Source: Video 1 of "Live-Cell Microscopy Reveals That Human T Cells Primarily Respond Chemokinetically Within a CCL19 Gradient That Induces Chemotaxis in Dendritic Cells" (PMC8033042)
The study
The authors use an under-agar assay with live-cell microscopy to film how human monocyte-derived dendritic cells (mDCs) and human T cells move when exposed to the chemokine CCL19, either added to one side or mixed uniformly into the gel.

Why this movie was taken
It is part of setting up the assay. Matured mDCs, labelled with a fluorescent cell dye, were placed in the middle of three wells (3 mm wide, 2 mm apart) punched in 0.5% agar. 100 ng CCL19 and 10 kDa Texas Red dextran, similar in size to CCL19, were added together to an outer well. Yellow is dextran; CCL19 itself is not visible. The caption calls the mDCs cyan, but in this file the cells appear magenta. Single panel, 10x objective; the wells are not labelled. Methods give one image per minute; the printed clock runs from 0 H to 6 H. Scale bar 100 µm.

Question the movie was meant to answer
How does the dextran signal change across the field over time, and what do the mDCs do meanwhile?

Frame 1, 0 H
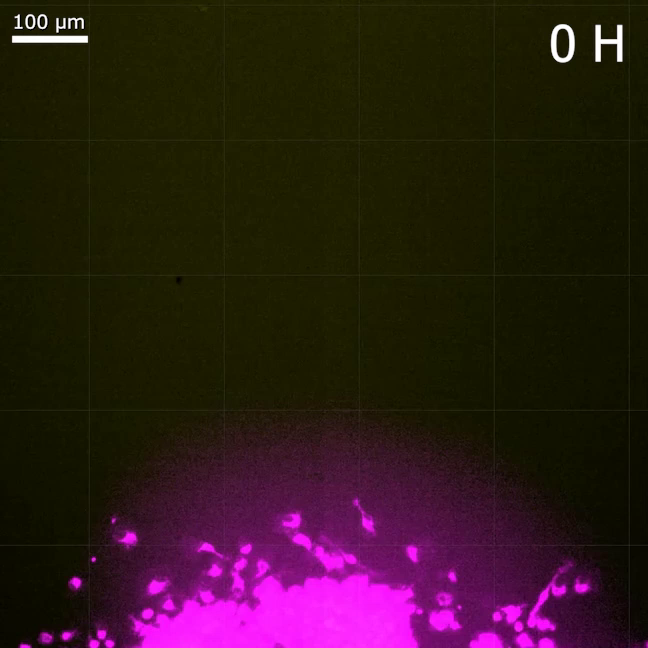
Mature monocyte-derived dendritic cells are packed at what is probably the edge of their well, facing a largely empty stretch of agar. Maturation normally equips these cells with CCR7, the CCL19 receptor that guides them through lymphatics to T-cell zones. Under agar, confined dendritic cells generally crawl in an amoeboid way, using actin flow and myosin contraction to squeeze between gel and substrate. CCL19 loaded in an outer well should diffuse through the gel. The 10 kDa dextran stands in for its spread, but not for receptor uptake, breakdown or binding of the chemokine; in collagen gels, labelled CCL19 and dextran form gradients of different shape [PMC9234131]. With free diffusion over 2 mm, a gradient should take hours to settle, so the experiment asks how it evolves while the cells respond.

At the start, dextran signal is faint but already about twice as strong at the edge farthest from the mDCs as beside their well. This could be the leading tail of dextran that entered before filming, although uneven illumination, which also dims the sides, could produce part of it. Most mDCs form a dense mass, but a few dozen lie outside it, the farthest about 100 µm ahead. Some are rounded, while others are elongated or carry thin processes, suggesting that they have begun polarising and entering the gap. One frame cannot show movement or its direction. The diffuse halo around the mass is probably out-of-focus dye light, not cells.

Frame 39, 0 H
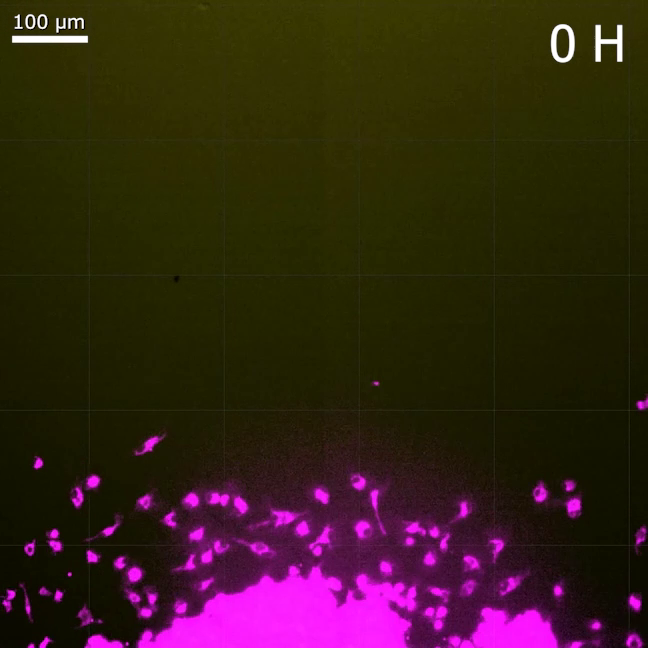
Dextran is now arriving from the side opposite the mDCs: its signal has risen gradually across the gap, by about two-thirds at the far edge and only slightly near the cells, giving a clearer slope that falls toward the cells. The loaded well therefore probably lies beyond that edge. The leading tail of diffusion can cross the gel well before a full profile forms, so a weak gradient can exist within the first hour. CCL19 probably follows a similar path, but its level at the cells is unknown.

Meanwhile many more mDCs have left the dense mass and crawled into the agar. The main front has moved forward by several tens of micrometres, with a few cells farther ahead. Individual cells alternate between rounded and elongated shapes, as expected of amoeboid crawling. Their courses are varied: only about 40% of movements point toward the dextran-rich side and a third point back, while cells also fan out sideways. Random dispersal from a crowded source could therefore explain much of this spread; CCR7-guided chemotaxis is possible but not yet distinguishable.

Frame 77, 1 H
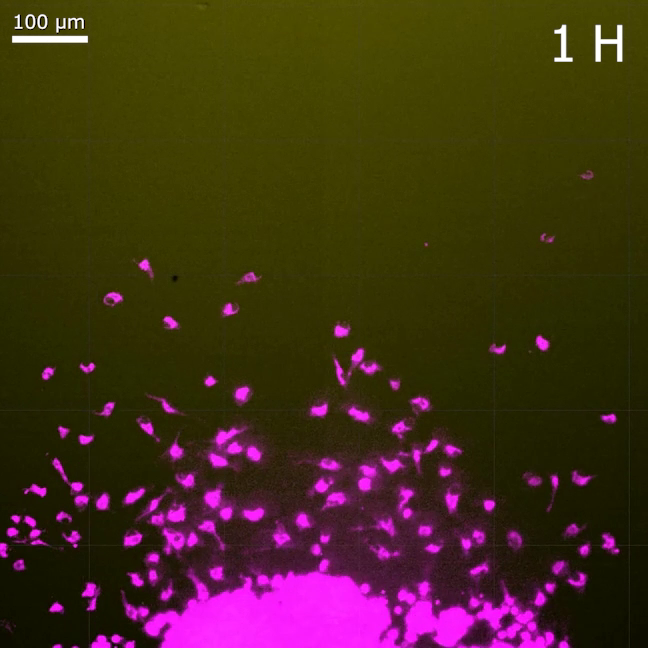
The mDCs are switching from local spreading to a sustained advance up the dextran slope. The main front has gained roughly 150-200 µm in about 46 minutes, and the leading cell on one flank about 300 µm, or 6-7 µm/min. This is typical of fast amoeboid crawling. Just over half of movements now point toward the source, and cells on both flanks head that way. Some trail thin tails back toward their well, as expected when actin drives the front and myosin retracts the rear. Random dispersal alone is now a less complete explanation, and CCR7-guided chemotaxis is more likely. A one-sided source also biases movement outward, however: in the study's companion movies mDCs hardly leave their well without chemokine, yet stream outward in uniform CCL19, so outward movement by itself does not show that cells read the slope.

Dextran has risen most at the far edge and less near the cells, so the gradient is steepening. Meanwhile the dense mass is loosening on one side into separate cells, probably feeding the stream.

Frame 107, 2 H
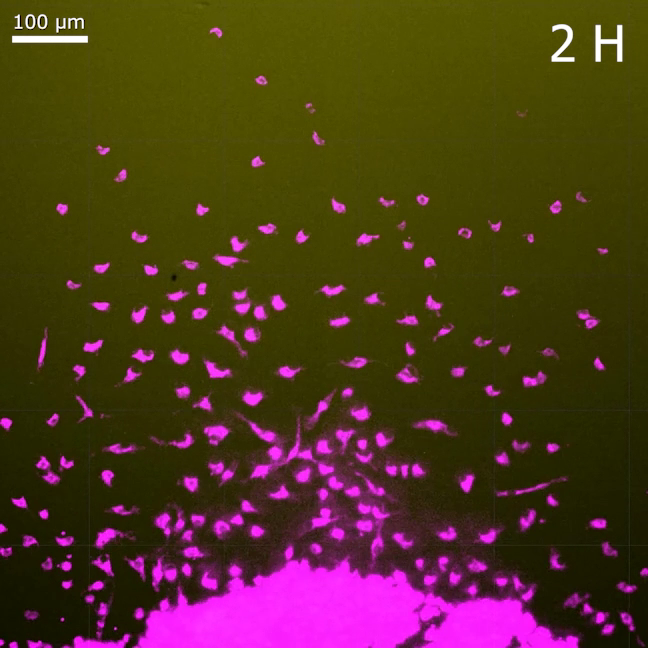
The mDCs are now advancing as a broad, directed stream: almost nine in ten movements point toward the source and hardly any point back. A leading group kept a nearly steady course up the dextran slope, its foremost cell travelling about 350-400 µm in 36 minutes, roughly 10 µm/min, while a typical tracked cell covered about 220 µm, or 6 µm/min. Many cells carry a dim, thin front toward the source ahead of a brighter body, consistent with sustained actin-driven polarity. Direction has sharpened as the dextran slope grew, which favours CCR7 guidance. It is not proof: in the companion movie with uniform CCL19, leaders are also directed hundreds of micrometres from their well, at about two-thirds of this pace, so persistent crawling from a one-sided source or a slope the cells make themselves could contribute.

Dextran keeps rising across the gap, most at the far side, so the slope persists. In other work, CCR7 takes CCL19 into cells within minutes [PMC6321256], so a crowd of mDCs could reshape its own gradient, which dextran would not reveal.

Nearer the well, stretched cells and thin strands appear transiently, probably as cells squeeze or drag adherent rears. The side of the mass that had loosened has since packed again: the well still supplies cells.

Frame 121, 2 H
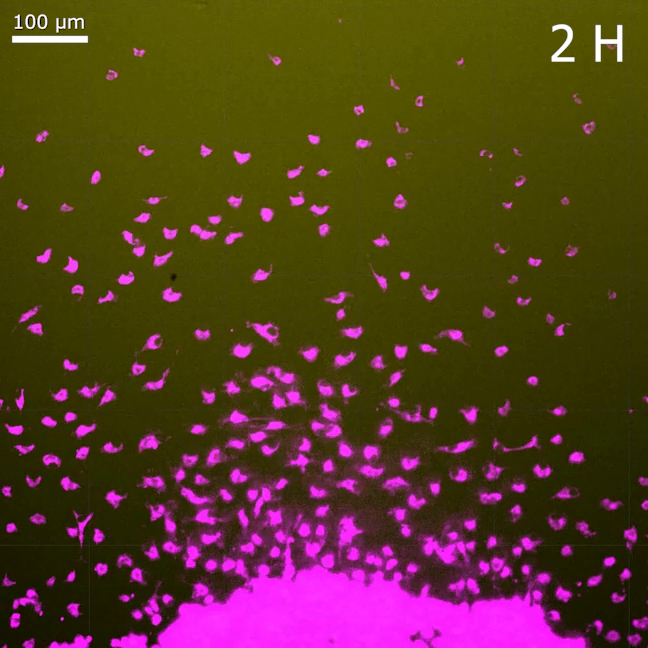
The mDCs are now leaving their well as a denser second wave behind the leaders, so recruitment up the slope is sustained. Several leading cells have moved beyond the view toward the source, and followers have refilled the agar within about 300 µm of the well. The well mass keeps much the same outline, though its saturated signal would hide any thinning.

Compact, crescent-shaped cells are the efficient movers: several advanced 100-140 µm in about 17 minutes, or 6-8 µm/min. Strongly stretched cells covered only about 50 µm. Probably their rears adhere or are trapped under the gel, so the front outpaces myosin-driven retraction; one later shortened into a broader body. Paths also differ, with one leader moving sideways as much as forward, so guidance biases the crawling rather than fixing each path.

Dextran goes on rising at about its earlier rate, by some 7-10% in this short interval, and keeps its slope. The renewed wave therefore needs no sudden change in gradient; cells may simply differ in when they polarise and squeeze out from the well.

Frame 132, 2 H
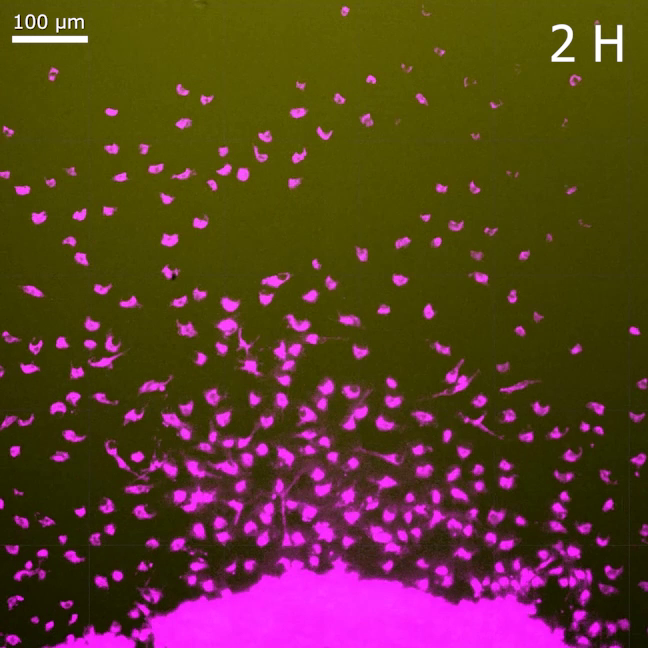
The second wave of mDCs is advancing up the dextran slope as a body, roughly keeping pace with the cells ahead. Its leading edge and the sparse band in front of it both shift toward the source, and trackable cells cover about 60-80 µm in 13 minutes, or 5-6 µm/min. Similar speeds in crowded and sparse agar suggest that, once outside, cells crawl at their own pace, so pushing from behind is probably minor. Cells still fill the agar next to the well, so release continues.

One mDC shows how a cell can stall. Stretched from the well edge, it frees its rear but remains a long, forked strand while compact neighbours pass. Probably two competing fronts and a trapped or adherent rear prevent myosin from pulling it together.

Dextran rises only slightly, so the advance continues under a nearly steady dextran slope; the CCL19 slope, if cells are consuming it, could differ.

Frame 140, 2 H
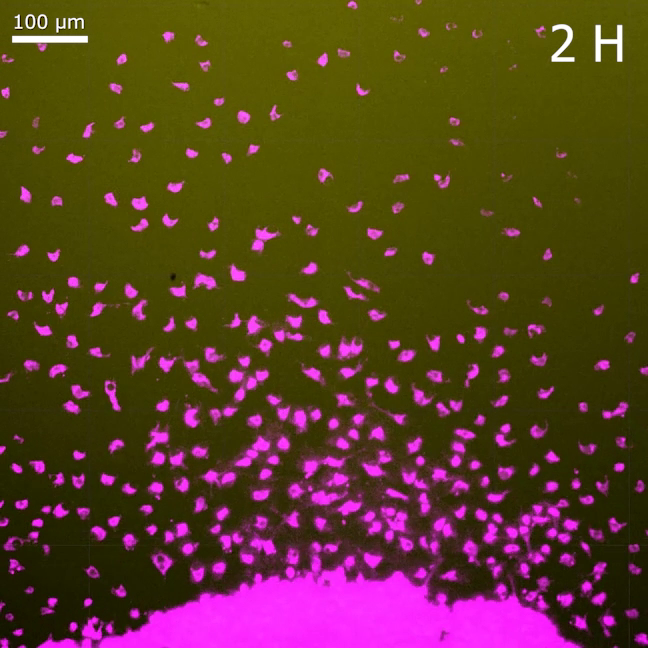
The mDCs keep up their advance, and the spacing they had on leaving the well is largely carried forward: the second wave, the sparse cells ahead and the gap between them all shift toward the source. A typical compact cell covers about 60 µm in just under ten minutes and the faster ones 70-80 µm, or 6-8 µm/min.

Stretching now looks less like a fixed stall. The forked strand near the well shortens to about half its length before it is lost among neighbours, and a long cell on one flank pulls in its tail while its body advances about as far as compact cells. Probably myosin contraction frees a held rear and one front wins. Another stretched cell stays drawn out and moves only about 50 µm, so recovery varies.

A notch and a small dark cleft open in one shoulder of the well mass. Departures may be locally depleting the supply, although this shoulder has opened and packed again before. Dextran keeps essentially the same slope, so steady crawling needs no steepening of it.

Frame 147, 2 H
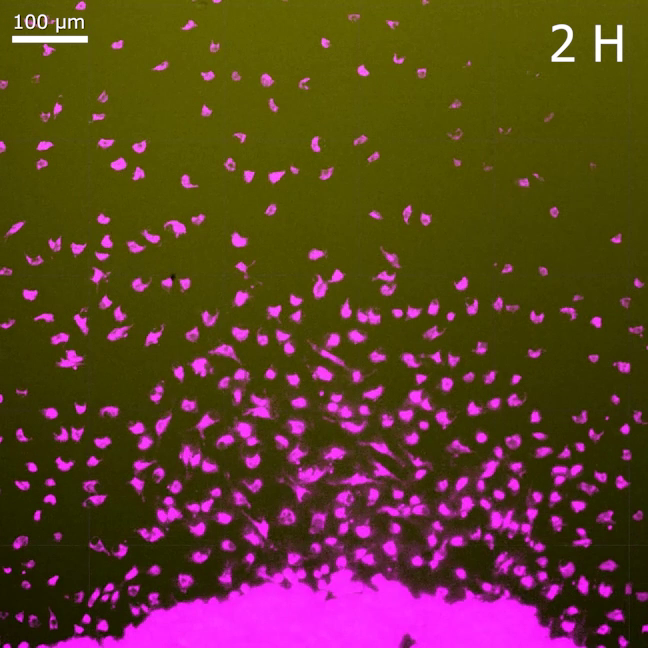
The well keeps releasing mDCs into the gap while those already outside crawl on up the dextran slope. Compact cells advance about 50-70 µm in a little over eight minutes, or 6-8 µm/min. At one flank of the well, a small cluster breaks up into separate cells that move outward, so release continues at the margin too.

The crowded zone behind the front holds back some cells: several become drawn-out spindles, and one lengthens while advancing only about 25-30 µm as compact neighbours pass. Probably the actin-driven front keeps extending while an adherent or trapped rear resists myosin contraction; collisions could contribute.

The notch in the well mass has become shallower and the dark cleft has shifted, so cells rearranging at the edge explain it better than local depletion. Dextran shows no clear change, leaving its slope intact.

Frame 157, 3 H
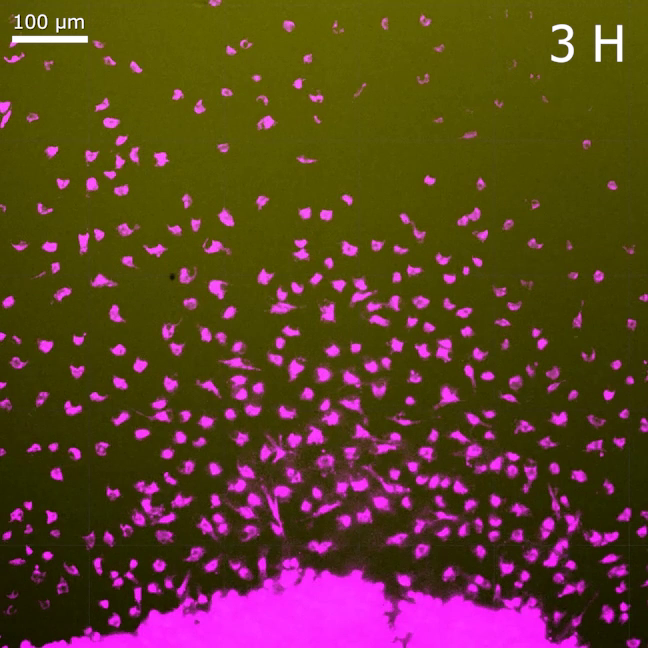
The mDC stream keeps advancing while the strip beside the centre of the well thins. Recognisable rows at the front of the second wave move about 70-80 µm toward the dextran-rich side in 12 minutes, roughly 6 µm/min, so crawling speed is unchanged. Beside the central well edge, however, departing cells leave a sparser strip that newcomers do not fully refill, while the flanks stay populated. The small cleft now reaches the margin and cuts into the mass. Local depletion could explain both, though cells shifting within the well could contribute.

Behind the front, a star-shaped cell or small cluster with several radiating processes gains only about 40 µm, and a nearby spindle lengthens as its thick body moves about 25 µm. Probably competing protrusions or persistent adhesion keep actin extension from becoming whole-cell movement.

Dextran keeps its slope, so the sparser release has no visible counterpart in the tracer.

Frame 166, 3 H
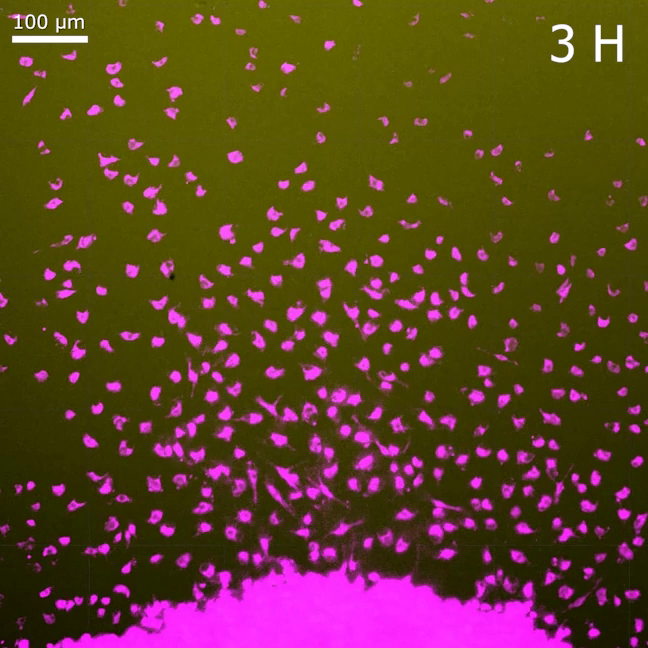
The mDC stream keeps moving at its established pace, while a patch of slow cells persists close behind it. A typical compact cell advances about 60 µm toward the dextran-rich side in 11 minutes and the faster ones 70-100 µm, roughly 6-9 µm/min.

Near the central well edge, several spindles lie almost parallel and point obliquely toward the source, gaining at most about 40 µm as compact neighbours pass. They are polarised yet slow, so misdirection is a poor explanation. Their rears are probably held by adhesion or by tight gel contact, and their clustering hints at a local physical cause. A nearby spindle lengthens, then partly shortens, so myosin contraction may free such cells only slowly.

The cleft in the well mass closes within a few minutes and a few new cells reappear in the sparse central strip, so cell rearrangement is more likely than lasting depletion. Dextran keeps its slope without clear change.

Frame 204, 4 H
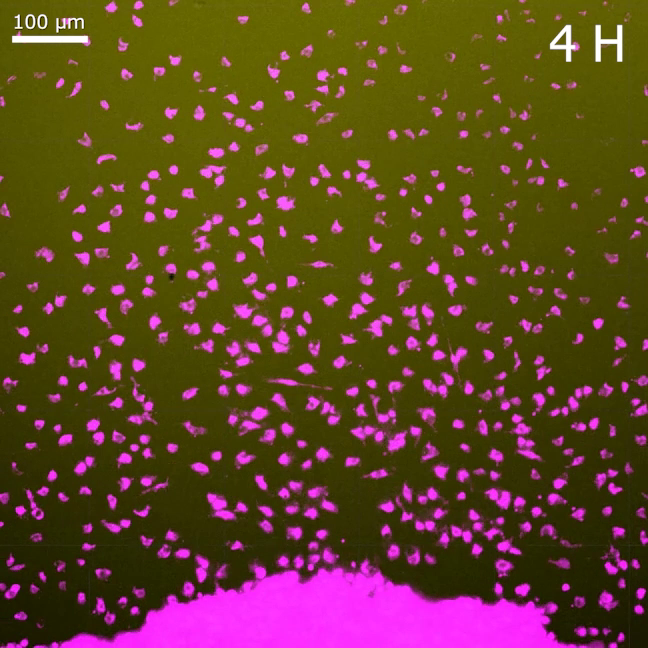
The mDC stream has grown from a crowded second wave into a column spanning almost the whole visible gap, because the well keeps releasing cells at full rate. About three to four cells a minute cross a line roughly 90 µm beyond the well, the highest rate so far, and the number outside the mass grows from about 375 to 455. A typical cell gains about 230 µm in 46 minutes, or 5 µm/min, and about four in five movements still point toward the source, so many cells now occupy the dextran-rich side.

Strands and small clusters emerge from the well edge and detach. The margin looks smoother in places by the end, but enough cells have left to keep the agar beside it populated; the saturated mass hides how many remain.

The patch of parallel spindles breaks up, and compact cells cross the same agar, so a fixed local obstacle is unlikely; reversible adhesion or crowding fits better. Farther out, a cell stretches across the slope to about 90 µm while gaining little ground, probably with opposed ends that contraction has not resolved. Dextran rises by about 5% and keeps its slope.

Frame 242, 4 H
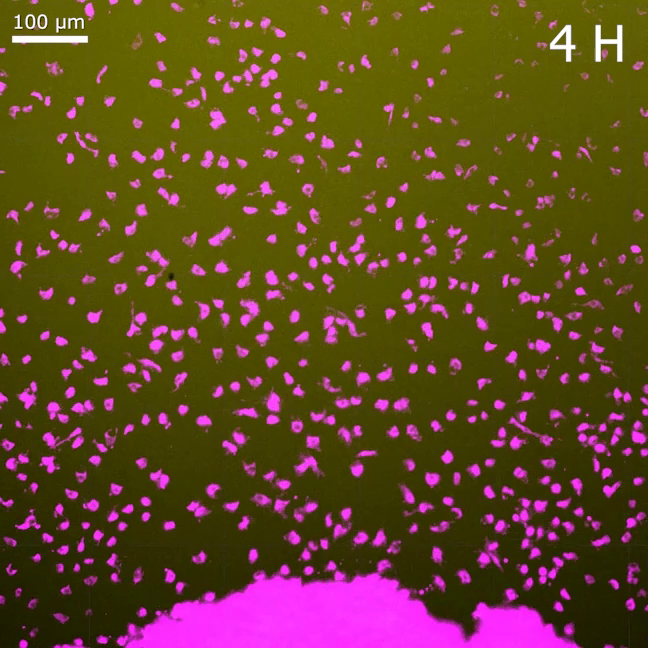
The mDC column fills out toward the dextran-rich side while its cells begin to hold their course less tightly. Compact cells still crawl at about 6 µm/min over short spells, but movements within 45 degrees of the source fall from about 80% to 73%, and to 65% at the far side, with more turns and occasional backward runs. Net progress is about 210 µm in 46 minutes, slightly less than before. Crowding, receptor desensitisation, or a CCL19 slope made shallower by diffusion and uptake could each loosen steering; none is visible here. In other work, dendritic cells lose direction within a minute when a CCL19 gradient is removed or made uniform [PMC9395945].

The well still releases about three cells a minute, so the stream is not running out. Single cells and a compact clump detach mainly on one shoulder, and the flank there stays crowded while the centre is sparser. The margin turns ragged, and a notch in this shoulder closes within minutes, then a deep one is open at the end. Probably the mass sheds cells locally and others flow in. Its outline elsewhere barely recedes, so many cells may be unready or unable to squeeze under the gel.

The cell stretched across the slope advances slowly, then shortens, before I lose it among neighbours. Dextran rises by only about 3% at the far side but about 10% near the cells, so its slope persists while becoming shallower relative to the local level.

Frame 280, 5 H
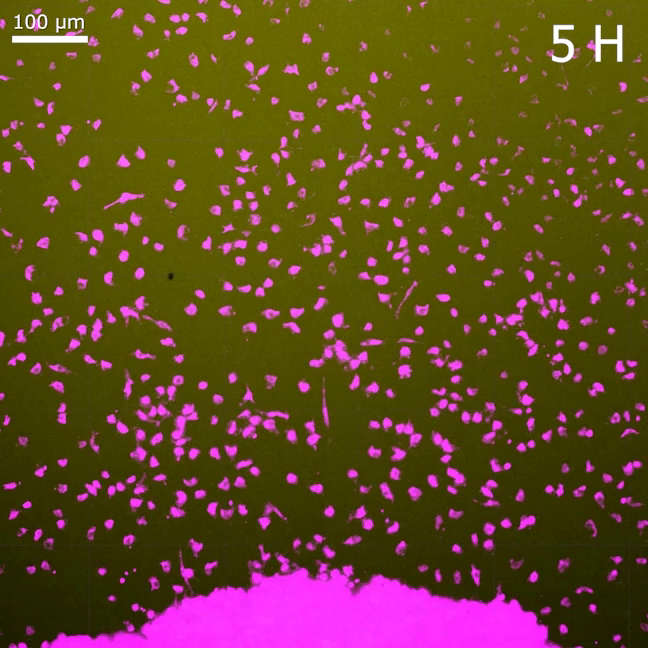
The mDC column is still fed by the well, but release eases and shifts away from the shoulder that had led it. About two and a half cells a minute now leave, and the count beside the well falls from roughly 110 to 80 as the shoulder becomes sparse, while buds and small clumps break from the central margin. Patches of cells 200-300 µm out probably left around or before the start of this interval, because net progress is now only about 4 µm/min. A crowded group farther up the shoulder's side of the gap is probably the cluster it shed. The deep notch there fills and the mass spreads for a time along the opposite flank, so cells inside the well probably flow or settle into vacated space, keeping departures patchy in place.

Out in the gap, short-term crawling stays near 5-6 µm/min, but only about 65% of movements point within 45 degrees of the source and one in nine points back. Guidance is therefore weaker, or more often overridden by collisions, rather than motility failing.

In the mid-gap, one mDC stretches along the slope from about 45 to 85 µm while its centre hardly advances and compact neighbours pass. Both ends extend, so probably two opposed protrusions, or a held rear, outcompete contraction.

Dextran keeps its slope and is at most slightly brighter, so the shifts in release probably reflect conditions in the well rather than a changing tracer gradient.

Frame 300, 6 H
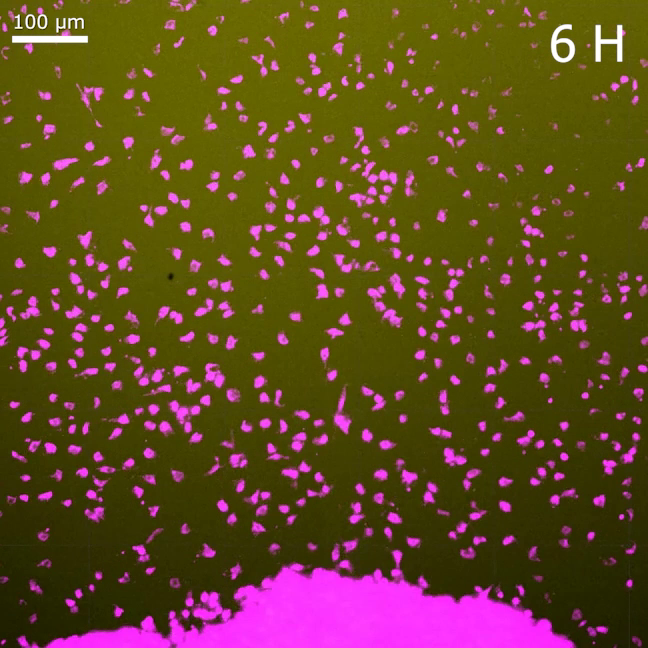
The mDCs still drift up the dextran slope, but on winding paths, as the site of release shifts again. Short-term crawling remains about 5 µm/min, yet only about 60% of movements point within 45 degrees of the source and one in seven points back, so net progress is near 4 µm/min. This is looser than earlier, though still more directed than in the companion movie with uniform CCL19 at the same age, where over a quarter point back.

During the last several minutes, one shoulder of the well mass splits open and sheds a clump and scattered single cells, while the opposite flank bulges outward by about 40 µm and then partly retreats. This fits local shedding with cells shifting inside the well, though loss of contact between cells could also contribute. Farther out, crowded patches loosen, leaving a more evenly filled column.

In the mid-gap, a strand stays almost in place at up to about 80 µm, then thins as a compact body appears toward its source-facing end. A stretched cell with its body at the rear soon occupies nearly the same spot. If this is a second cell, a local sticky or tight patch becomes plausible again.

Dextran has nearly levelled off and keeps its slope: the tracer gradient outlasts hours of migration, although CCL19 itself remains unseen.

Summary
Mature mDCs crawl out of a packed well and up a slope of dextran, the tracer for co-loaded CCL19. Early in hour 0, dextran is faint with at most a weak fall toward the cells, and a few dozen mDCs lie outside the mass. Over that hour the slope grows while cells move in varied directions. During 1-2 H spreading becomes a sustained advance, and by 2 H almost nine in ten movements point toward the source. A denser second wave follows in 2 H and fills most of the gap by 4 H. Release peaks at 3-4 cells/min late in 3 H, then eases to about 2.5 by 5-6 H. From 4 H courses loosen: about 60% of movements point toward the source at the end.

Cells crawl at about 5-7 µm/min, the fastest leaders near 10. This suits amoeboid crawling, in which actin drives the front and myosin retracts the rear. CCR7 sensing of CCL19 is the likely guide, known from other work; neither is visible here.

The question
The movie answers the descriptive question clearly. Dextran rises first and most on the side opposite the mDCs, reaching half its final rise there at about 1.5 H but near the cells only after about 2 H, as expected of diffusion. The difference across the view is nearly complete by 2-2.5 H and then holds to 6 H. The whole field keeps brightening slowly, proportionally more near the cells, so the slope becomes shallower relative to the local level. Meanwhile the mDCs go from a few outside the well, to a directed stream at 2 H, to a column across the visible gap at 4-6 H.

It answers only partly whether the gradient guides them. In the study's companion movies, mDCs without chemokine mostly stay near their well and wander. In uniform CCL19 they also stream outward at first, but more slowly (3-4 µm/min), and lose direction steadily. CCL19 thus appears to promote exit, while the added slope goes with faster, longer-lasting direction. These are single movies, and dextran cannot report CCL19 uptake or binding.

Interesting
1. Direction weakens from 4 H although the dextran slope persists and cells keep crawling. A flatter CCL19 profile, receptor desensitisation or crowding could explain it. I am fairly sure of the pattern, unsure of the cause. Test: image labelled CCL19, refresh the source at 4 H, and vary cell number.

2. Some mDCs stretch to about 80-90 µm and nearly stall while compact neighbours pass; several later shorten. Rear adhesion, tight gel or competing fronts may outpace contraction. I am confident of the stretching, less of its cause. Test: image actin, myosin and adhesions; inhibit ROCK or block integrins; vary agar stiffness.

3. mDCs leave a well in uniform CCL19 as a directed stream too. Crowding alone is a poor explanation, since without chemokine few leave; cells may create an outward slope by taking up CCL19, which CCR7 does in other cells [PMC6321256]. The observation is firm, the explanation a guess. Test: image labelled CCL19 around the well and use uptake-impaired or CCR7-deficient cells.

Release sites also shift along the well, but the total outflow changes smoothly, so bursts are local.

